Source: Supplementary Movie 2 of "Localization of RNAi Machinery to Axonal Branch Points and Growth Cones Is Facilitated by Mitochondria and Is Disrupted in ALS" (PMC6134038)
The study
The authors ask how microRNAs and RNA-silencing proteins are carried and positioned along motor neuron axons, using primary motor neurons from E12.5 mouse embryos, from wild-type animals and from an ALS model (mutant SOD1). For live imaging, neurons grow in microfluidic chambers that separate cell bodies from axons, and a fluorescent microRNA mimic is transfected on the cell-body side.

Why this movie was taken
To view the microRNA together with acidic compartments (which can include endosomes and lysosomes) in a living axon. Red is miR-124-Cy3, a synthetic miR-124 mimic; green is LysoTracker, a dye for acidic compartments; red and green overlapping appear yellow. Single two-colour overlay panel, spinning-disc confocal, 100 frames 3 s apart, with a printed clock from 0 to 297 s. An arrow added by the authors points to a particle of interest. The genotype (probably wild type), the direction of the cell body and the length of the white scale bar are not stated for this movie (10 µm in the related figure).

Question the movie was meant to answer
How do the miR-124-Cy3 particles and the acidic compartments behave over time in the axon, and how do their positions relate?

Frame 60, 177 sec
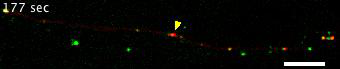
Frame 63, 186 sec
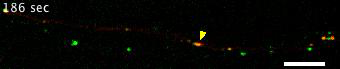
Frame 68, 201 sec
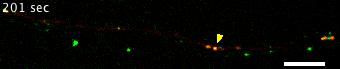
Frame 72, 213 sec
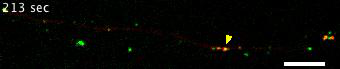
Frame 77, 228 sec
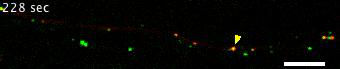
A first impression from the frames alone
The arrowed carrier resolves into several mimic-bearing organelles, and part of it reverses direction. Seen: the bright carrier elongates at 189 s and shows two double-labelled spots about 2 µm apart by 201 s. The leading spot goes on, while the rear one becomes two spots and runs back around the bend at 213-228 s, leaving nothing in its place. Inference: what looked like one RNA carrier was probably a convoy of at least three tethered or closely packed organelles, or one that divided, with motor balance set separately on each. If fission, one organelle's RNA load was split and sent both ways, a possible means of distributing miRNA. Reversal is less certain than separation, because oncoming cargo could have crossed.

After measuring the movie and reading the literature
MicroRNA organelles meet, travel as one, then part
In one event in one living motor axon, an apparently single microRNA carrier formed as separate cargoes came together, and within about 45 seconds part of it left as two spots running back the other way.

What cannot be shown comes first: this is one event in one axon, and for frames 59-67 the carrier is unresolved, so contact and fusion cannot be told apart and no label follows which organelle is which.

The reader's observation itself holds. After the bend the arrowed miR-124-Cy3 carrier is long (6.6 px against 4.5 before), shows two double-labelled peaks 1.7-2.9 µm apart from frame 68, and the rear part becomes two spots that run back around the bend at about 0.5-0.6 µm/s while the leader creeps on at 0.15 µm/s. The rear site is left empty. The paper's kymograph marks retrograde as rightward, so the leader heads for the cell body and the two spots toward the axon tip; they later park or wander.

The reader feared an oncoming cargo. Ahead of the carrier no anterograde path exceeds a minimum red signal of 15, against about 100 for the reversing spots and 81-197 for known cargo. The cargo ahead does dim for a while but goes on and recovers. Reversal is well supported.

Still frames missed the joining. A second double-labelled cargo trailed the arrowed one, closed on it while it was halted, and was lost beside it at frames 58-59, 168-174 s. The carrier then gained red by about 1300-1400 units and later lost about 2200 as the spots left; green also rose and fell. This supports parts coming together and parting. It does not close the books: the follower alone measured 2425, more than the gain, and red is saturated. A further cargo met at frames 49-50 may also have joined, but the carrier was not clearly brighter afterwards.

So 'several organelles in convoy' is the best reading, with the correction that the convoy formed during the movie. Separate motor balance on each and splitting of one RNA load are untested. Fission remains possible.

The source paper plots the tracks in Fig 5 and counts direction changes in Fig 6, but calls the object a single particle and says nothing of meeting or parting; Figs 4, 7 and Supp Fig 5 add nothing on it. Two-way transport of RNA on late endosomes or lysosomes and stalling or reversal in crowded axons are in print. The lesson is modest: in this movie at 3 s per frame, a 'single' carrier was for a time a cluster. The mimic's place in acidic organelles may partly reflect lipid delivery (inference).

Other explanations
(1) Fission of one organelle, or of a fused one, with its RNA divided and sent both ways: about 18%. For: unresolved elongated body for some 30 s; sum of parts 6800 near composite 6409; loss at parting exceeds gain at joining. Against: cargo had just joined, so division is not needed; conservation is equally expected of a convoy.
(2) Fusion with content exchange, then parting (kiss-and-run): about 7%. Red/green of the leader little changed (1.98 to 1.74), but the ratio is noisy.
(3) Oncoming anterograde cargo crossing the carrier: about 3%. Against: no path ahead; the dim spot at s 222 (about 330 red) is too faint. For: the cargo ahead at s 229-239 does dim, about 1350 to 700-1000, at f69-76, though it then goes on and recovers to 1284-1880.
(4) Artefact: about 2%. No duplicated frames (smallest difference 2.59, median 3.61); stationary spots stay put; both spots seen in both channels over several frames.
For the small spot moving back at f59, a split from the follower is only one reading; its red/green (0.81) matches the s 139 cargo (0.82).

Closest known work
Nearest in behaviour, opened by keyword: PMC6823667, review on crowding in axons: moving cargo stalls at stationary cargo, and cargo reverses, which may bypass obstacles or spread cargo along the track. Same: stall and reversal of organelles; differs: no miRNA convoy in the passages read. PMC6134038 (opened): same movie, tracks plotted, direction changes counted. PMC7699167 (review, opened): pre-miR-181a-1 moves both ways on late endosomes/lysosomes (Corradi 2020, primary paper not opened). PMC6333918 (opened): RNA granules on late endosomes, both directions. PMC6890474 (opened): RNA granules on lysosomes via ANXA11; its fission/fusion concerns condensates. PMC4695265 (Che 2016, slowing at stationary organelles): closed to this tool. PMC5026700, PMC8610251: abstracts only, lysosome kissing and fusion-fission outside axons. Left as new: one described case of miRNA-bearing acidic cargo joining, moving together and parting in opposite directions.

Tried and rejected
Oncoming cargo by straight-ray search with positive controls: found none. Cargo ahead and dim spot as source: not adequate. Exact intensity bookkeeping: kept only as a sign of gain then loss, since the equal-window test gave a gain smaller than the follower. Whole-region sums: wander between about 6000 and 9900 red at f49-59, too loose to prove conservation. Automatic following of the carrier: neighbours enter the window. Video_1 kymograph: swamped by background mitochondria and the outline. Loss of LysoTracker from the red-rich reversing spot: not pursued, weak green.

